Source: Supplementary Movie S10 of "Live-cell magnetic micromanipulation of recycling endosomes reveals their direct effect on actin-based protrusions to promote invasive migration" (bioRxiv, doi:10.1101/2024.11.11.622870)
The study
The authors use a magnetic tip to move Rab25, a regulator of recycling endosomes, inside living A2780 human ovarian cancer cells, and test what its position does to the cell. Rab25 is fused to mCherry and an anti-GFP nanobody, so it binds microinjected GFP-coated magnetic nanoparticles (GFP-MNPs).

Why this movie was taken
It uses Rab25 dC, a mutant lacking the C-terminal membrane attachment site ("membrane-free" Rab25), in cells on a fibronectin-coated coverslip. Spinning-disk confocal; the figure shows one Z plane. After a title card there are four panels: top left, mCherry-Rab25 dC (amber); bottom left, active RhoA probe iRFP670(3x)-RBD(4x) (colour scale from dark blue/purple to yellow/white); top right, the probe merged with brightfield, where the tip appears as a dark shadow; bottom right, GFP-MNPs (green). "+ Magnet" and yellow arrowheads are the authors' marks. Scale bar 10 µm. The title card says 25 min; the last frame's clock reads 1:01:14 (probably h:min:s). Frame interval not stated.

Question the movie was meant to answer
Does the active RhoA probe signal change, or not, when membrane-free Rab25 is moved with a magnet?

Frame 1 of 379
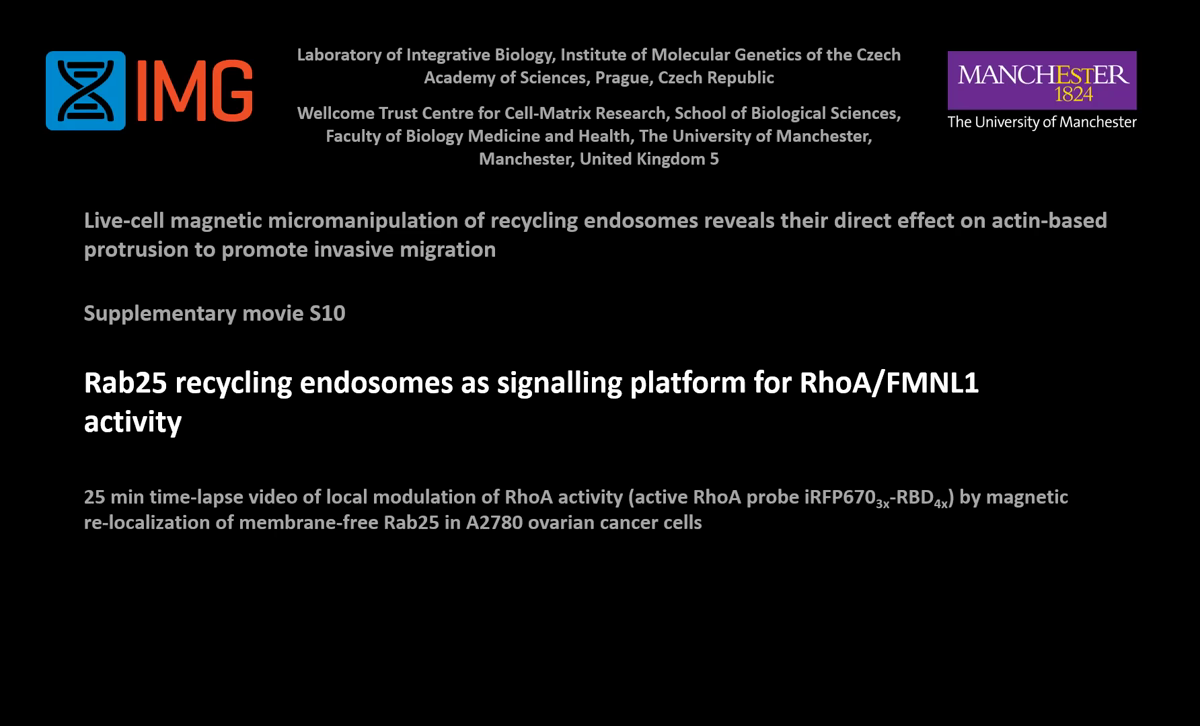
Rab25 is a small GTPase that, in its normal form, carries C-terminal prenyl lipids that anchor it to recycling endosomes, the vesicles that return integrins and other cargo to the plasma membrane. In migrating cancer cells on fibronectin, this traffic is known to support protrusion at the cell front. RhoA is a second switch: when GTP-loaded it sits mainly on the plasma membrane and engages effectors such as formins, including FMNL1, which assemble actin filaments, and ROCK, which drives myosin contraction. Rho-binding domains of this kind bind GTP-loaded RhoA, and also RhoB and RhoC, while unbound probe fills the cytosol (shown for a related sensor, PMC8445605). Local enrichment of iRFP670-RBD therefore suggests activity, although local cell thickness also affects its brightness.

The experiment separates the Rab25 protein from the endosome. Rab25 dC lacks the membrane anchor but still binds GFP-MNPs through its nanobody, so the magnet should gather protein and particles with little or no attached membrane. If RhoA activation needs the endosome as a platform, the probe should stay unchanged where Rab25 dC collects; if the protein alone suffices, the probe should rise there.

No cell is visible yet: this frame is a title card announcing relocalization of membrane-free Rab25, so the starting distributions of Rab25 dC, particles and active RhoA remain unknown.

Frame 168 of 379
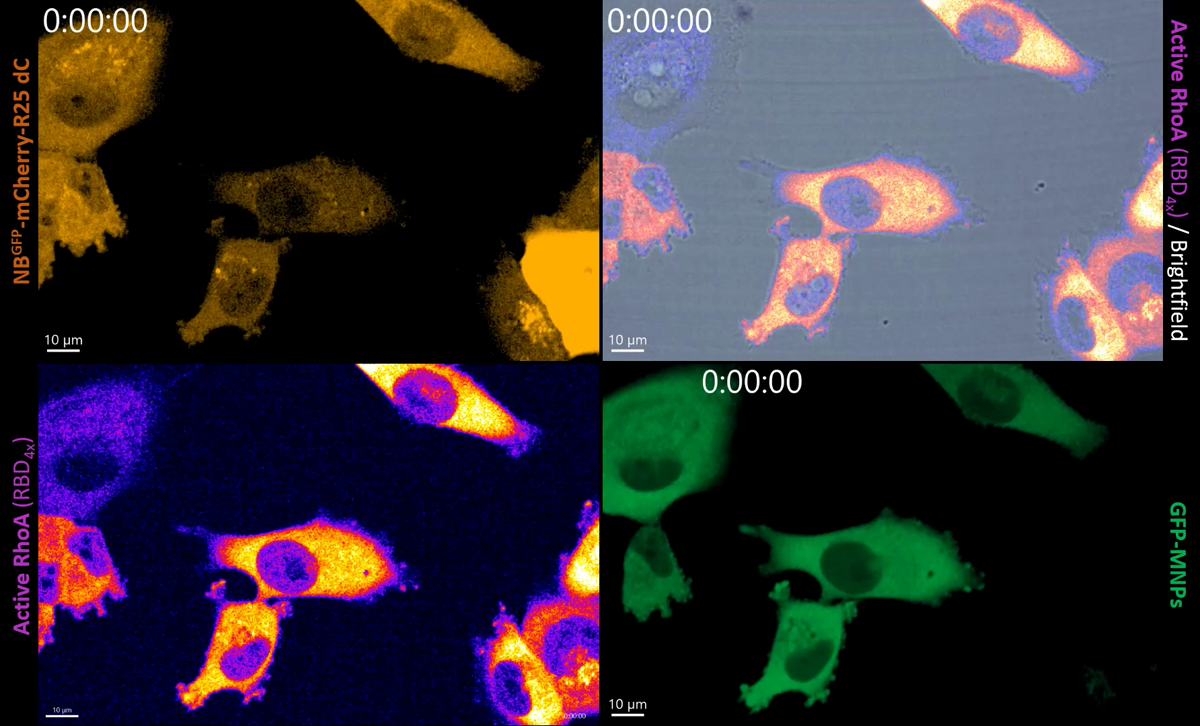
Before any pull, the central cell shows Rab25 dC and GFP-MNPs spread through its cytoplasm without a large focus, as expected for a protein that has lost its membrane anchor. A few small Rab25 dC puncta in neighbouring cells could be aggregates or residual association with vesicles. The particles are kept out of nuclei, probably because they are too large for nuclear pores, and the central cell's Rab25 dC is also dim there, consistent with some being particle-bound. The cells at the right edge contain Rab25 dC but almost no GFP-MNPs, so they probably were not injected and should not respond to the magnet.

The active RhoA probe fills the thick cell body and falls off in the nucleus and thin, spiky margins. This broad pattern probably includes unbound probe and cell thickness, and differences between cells partly reflect expression. No magnetic tip is visible, making this the baseline for a local change.

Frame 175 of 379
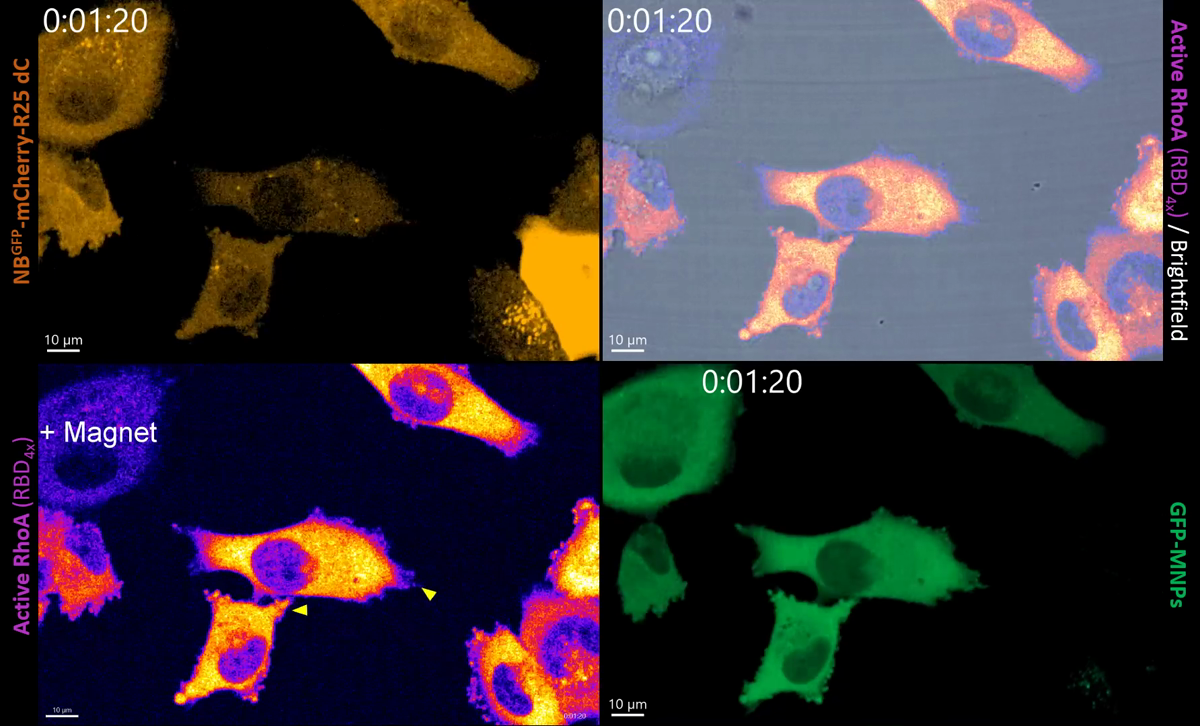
The pull has not yet begun to act: the "+ Magnet" mark is on, but the tip's shadow is absent from the brightfield and the membrane-free Rab25 has not gathered at either marked site, the right-hand tip of the central cell or the upper right corner of the cell below it. GFP-MNPs and Rab25 dC still fill the cytoplasm of both cells without a focus there, so this is effectively time zero.

Active RhoA probe likewise shows no new enrichment at the arrowheads beyond what the shift in focus brings in; the central cell's tip remains thin and dimmer than its body. Small blebs and spikes have rearranged around the cells by 1:20, including uninjected cells at the right edge, whose Rab25 dC puncta also look sharper and more spread. Such field-wide change points to a small focus shift toward the coverslip plus ordinary edge turnover, rather than a Rab25 response. This matters for what follows, because thin margins gain probe signal whenever the plane moves down, whether or not RhoA is activated there.

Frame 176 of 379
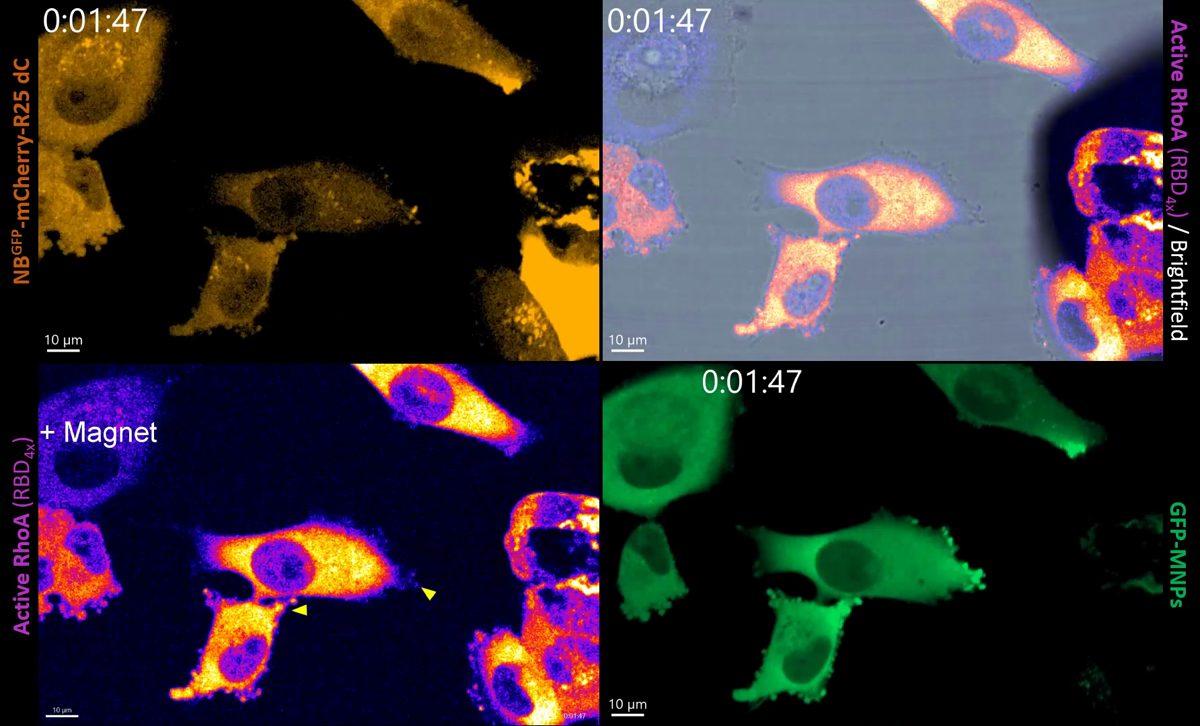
The magnetic tip is now in place, its dark shadow covering the right edge, and it is already pulling particles with membrane-free Rab25 attached. Within 27 s on the clock, GFP-MNPs collect as bright beads along the margin of the central cell facing the tip, at the marked corner of the cell below, and at the near end of the upper cell. Rab25 dC brightens at the same places, so the nanobody link holds. Particles can therefore cross crowded cytoplasm within half a minute. Cells farther away on the left show no such focus, as expected if force falls steeply with distance.

Active RhoA probe does not rise selectively with Rab25 dC. The central and upper cells' loaded ends stay dim. A knob at the lower cell's corner reaches cell-body level, but the bodies brighten too and a bleb at that cell's unloaded far end is brighter, so a small change of focus explains this at least as well. The uninjected cell under the tip is hollowed and distorted, probably by direct mechanical compression, so its bright probe patches should not be read as a Rab25 response.

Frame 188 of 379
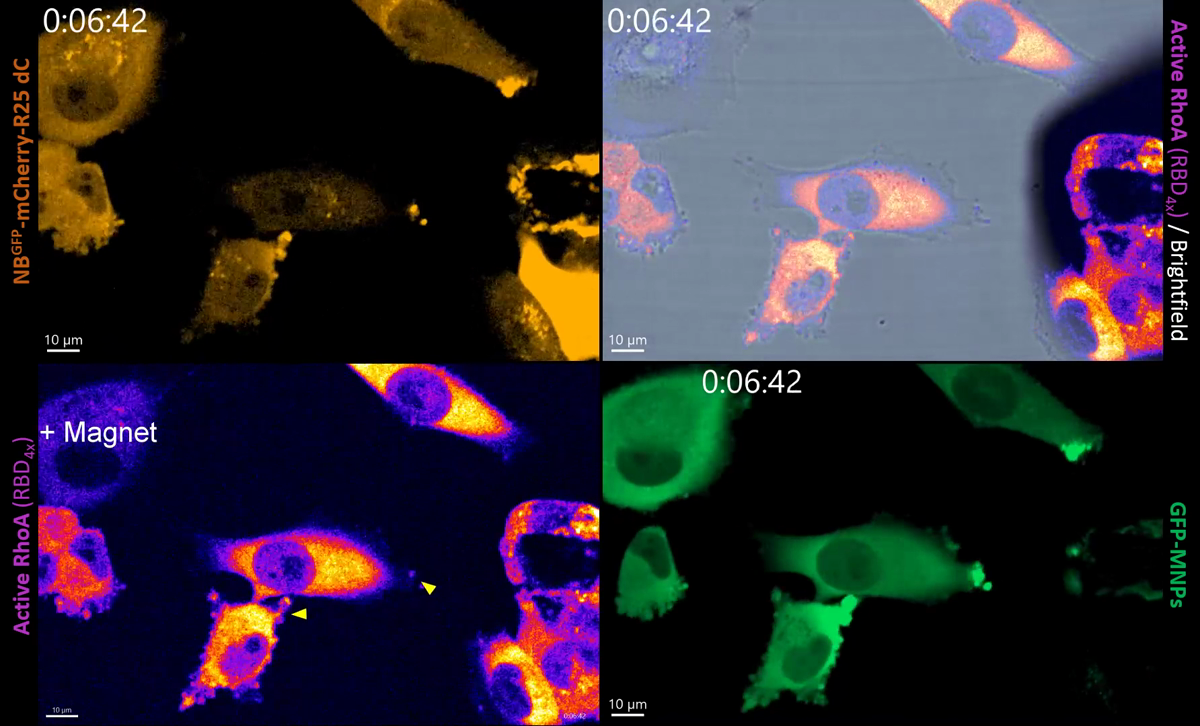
The magnet holds membrane-free Rab25 in compact foci, yet RhoA shows no lasting activation around them. In the central cell, beads that lined the facing margin merge into one tight GFP-MNP cluster at the tip, with Rab25 dC in the same place, mostly within the first minute. The lower cell's marked corner gains Rab25 dC over about four minutes and the upper cell's end keeps a similar focus. The central cell's cytoplasm dims in both signals, from depletion into the cluster, bleaching or both.

Active RhoA probe stays weak at the central cell's focus, showing only a faint, flickering speck. At the lower cell's corner a small bleb flares slightly above cell-body level near three minutes, but a larger, brighter bleb swells at the same time at that cell's far end, away from the Rab25, and both subside. This is probably ordinary bleb turnover. The loaded ends of the central and upper cells fade, and so do unloaded thin margins, which fits a slow drift of focus away from the coverslip. About five minutes of concentrated protein without a sustained probe rise suggests protein alone is insufficient, though slower responses remain possible.

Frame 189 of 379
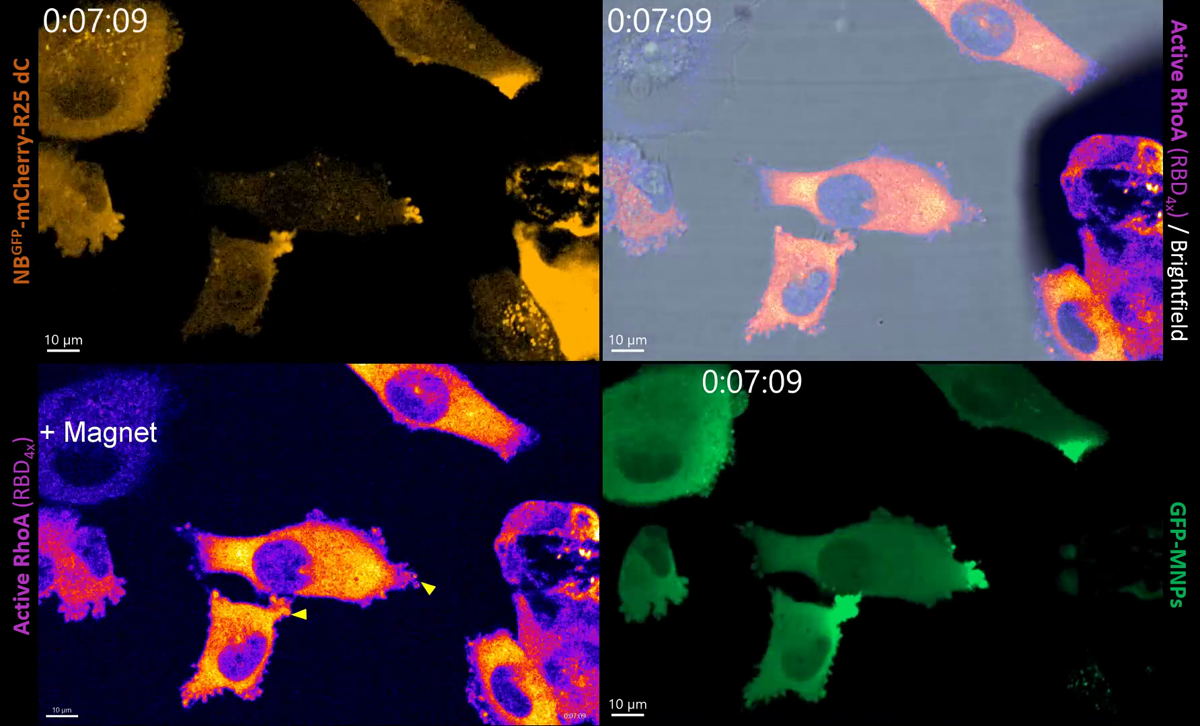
The cells' true footprint on fibronectin comes into view, and RhoA still shows no selective activation where membrane-free Rab25 is held. Within 27 s every cell looks broader and more spiky, including distant and uninjected ones, and the central cell's nucleus shows a notch with a small probe-bright spot in it. That synchrony points to a focal shift toward the coverslip, not a burst of spreading.

In this lower plane, the central cell's Rab25 dC and GFP-MNP cluster is not detached: it fills small knobs on a tip continuous with the cell body. The large cell at the far left also shows a particle-rich rim on its tip-facing side, so the pull reaches farther than the higher plane revealed. Active RhoA probe now appears at the loaded ends of the central and upper cells, but it is weaker there than in the cell bodies and resembles unloaded margins. The lower cell's corner likewise does not stand out. This apparent gain is therefore probably cytoplasm entering focus.

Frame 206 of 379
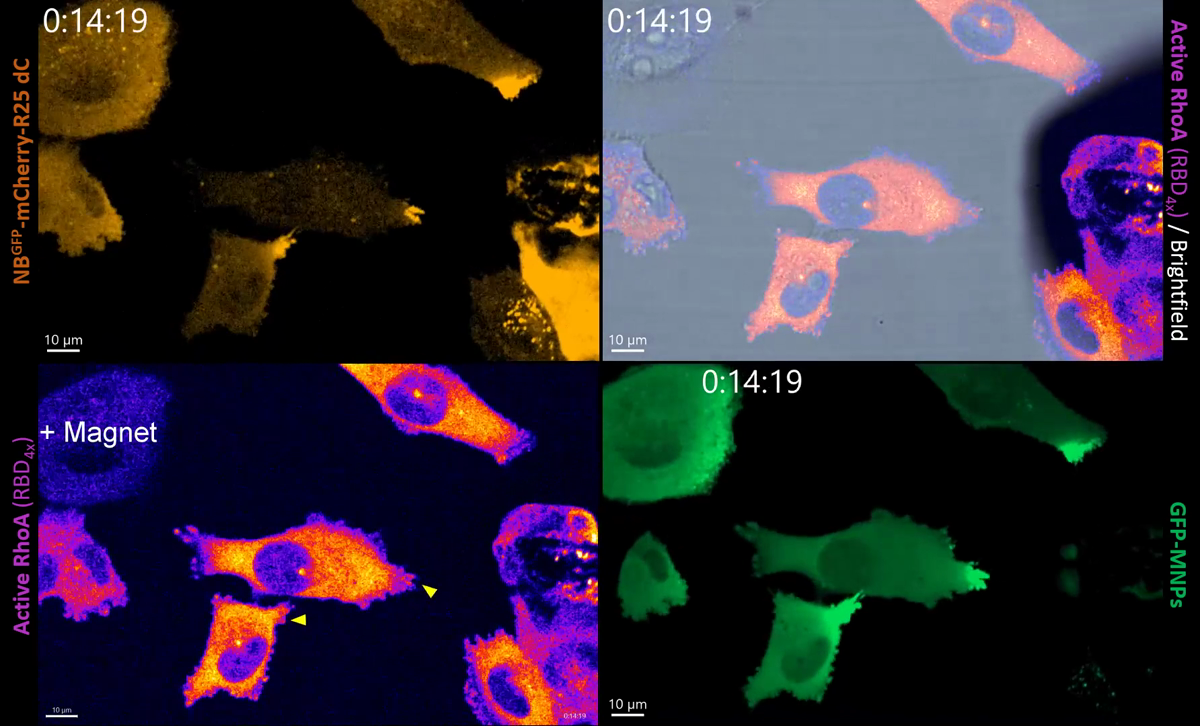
Seven more minutes of holding membrane-free Rab25 at the cell ends still produce no sustained RhoA activation there. GFP-MNPs and Rab25 dC stay concentrated in all three loaded cells, so the lack of response is not due to lost cargo. The lower cell's corner is remodelled, from a rounded, knobby end into a narrow spike still filled with both signals, and the central cell's tip becomes more finger-like. Magnetic pull on packed particles could draw out this thin membrane, though ordinary edge turnover is also possible.

Active RhoA probe brightens for a few minutes in the lower cell's knobs, then falls as the spike narrows, while the central and upper ends stay weaker than their cell bodies. The clearest probe gain lies elsewhere: compact spots at the nuclei of the central, lower and upper cells grow brighter even as the cell bodies dim, the central one by roughly 40%. They lie away from the Rab25 foci and could be a perinuclear or centrosomal pool, or probe aggregates. Neither marked cell visibly advances toward the magnet, so recruiting the protein without its endosome appears insufficient so far.

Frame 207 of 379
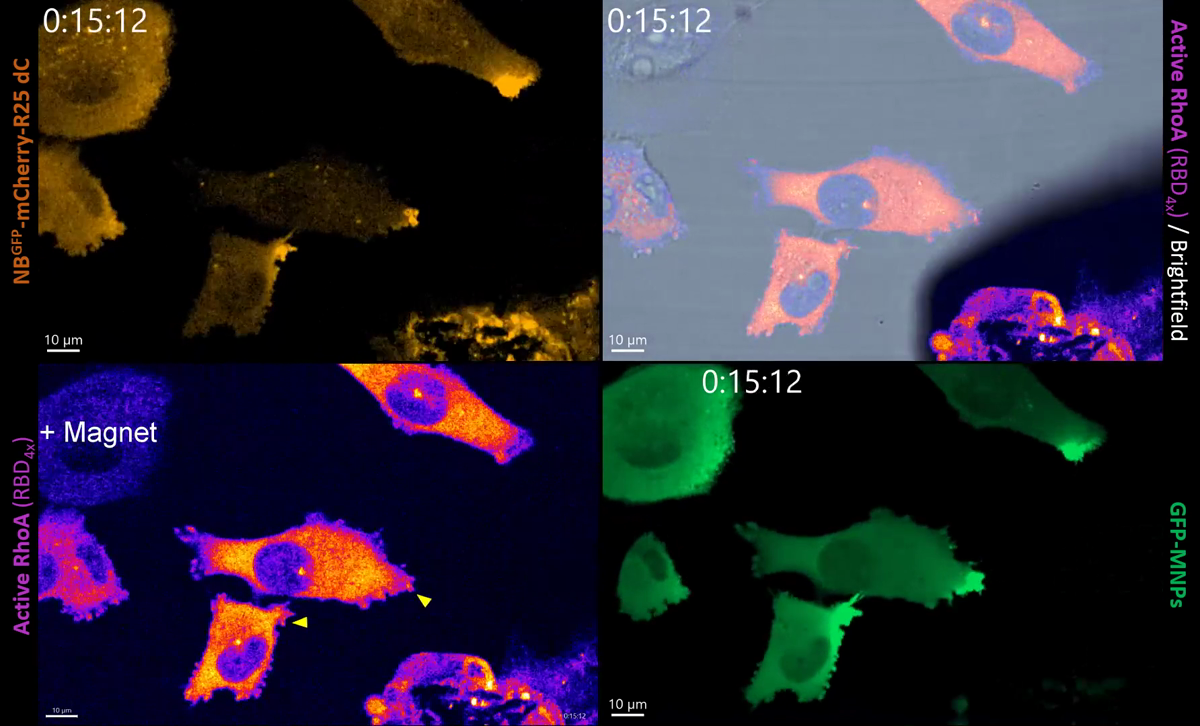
The magnetic tip has been repositioned, so its pull on the membrane-free Rab25 now comes from below and to the right of the marked cells, but RhoA does not respond within this 53 s step. GFP-MNPs and Rab25 dC remain at the ends of the central, upper and lower cells. In the lower cell the cargo may be settling slightly below the spike, toward the new tip position. Active RhoA probe at all three loaded ends is still weaker than in the cell bodies, and the spots beside the nuclei persist where they were.

The hollowed, uninjected cell travels with the tip and keeps its ring-like shape, while its punctate neighbour is no longer recognisable in its former place. These cells were therefore probably stuck to the tip and dragged or torn from the fibronectin, not merely compressed as I suggested earlier. Their bright probe and Rab25 dC patches reflect mechanical damage. The marked cells keep their shape and position, so the lack of response there is not explained by similar injury.

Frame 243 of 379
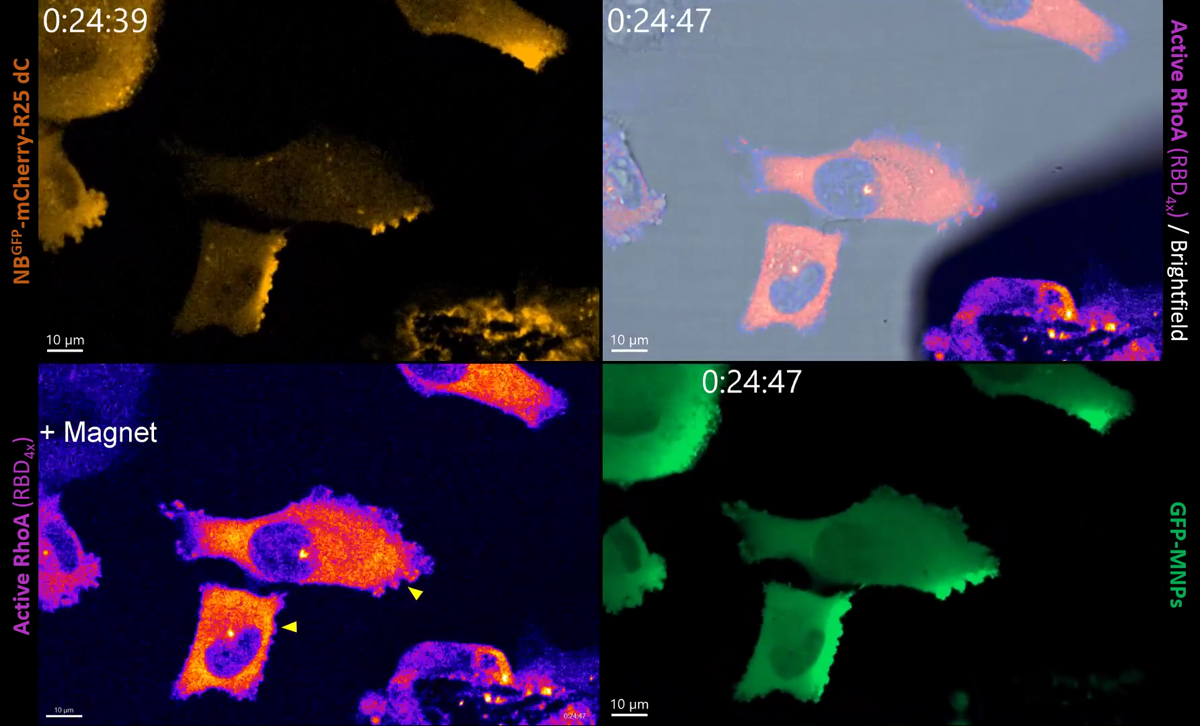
The membrane-free Rab25 follows the moved magnet, yet RhoA still does not switch on where it resettles. Mostly within about five minutes, GFP-MNPs and Rab25 dC in the lower cell leave the corner spike, which shortens, and line the whole side facing the tip. In the central cell they spread from the finger-like end into small knobs along its underside. Such easy sliding suggests cargo held against the cortex by force rather than firmly anchored.

Active RhoA probe does not follow. Along the lower cell's loaded side, Rab25 dC becomes about four times brighter than on the opposite side, while the probe on the two sides stays nearly equal. The central cell's underside is somewhat brighter for probe than its thin upper margin, but it was so before the cargo came and does not rise as Rab25 dC accumulates. In the far-left cells the tip-facing rim of particles, already present before the move, strengthens and shifts toward the new tip position. The spots at the nuclei keep brightening.

In the last two minutes the cells seem to move apart, but the scale bar lengthens by about a tenth as well, so the image is being enlarged and this is not migration or stretching.

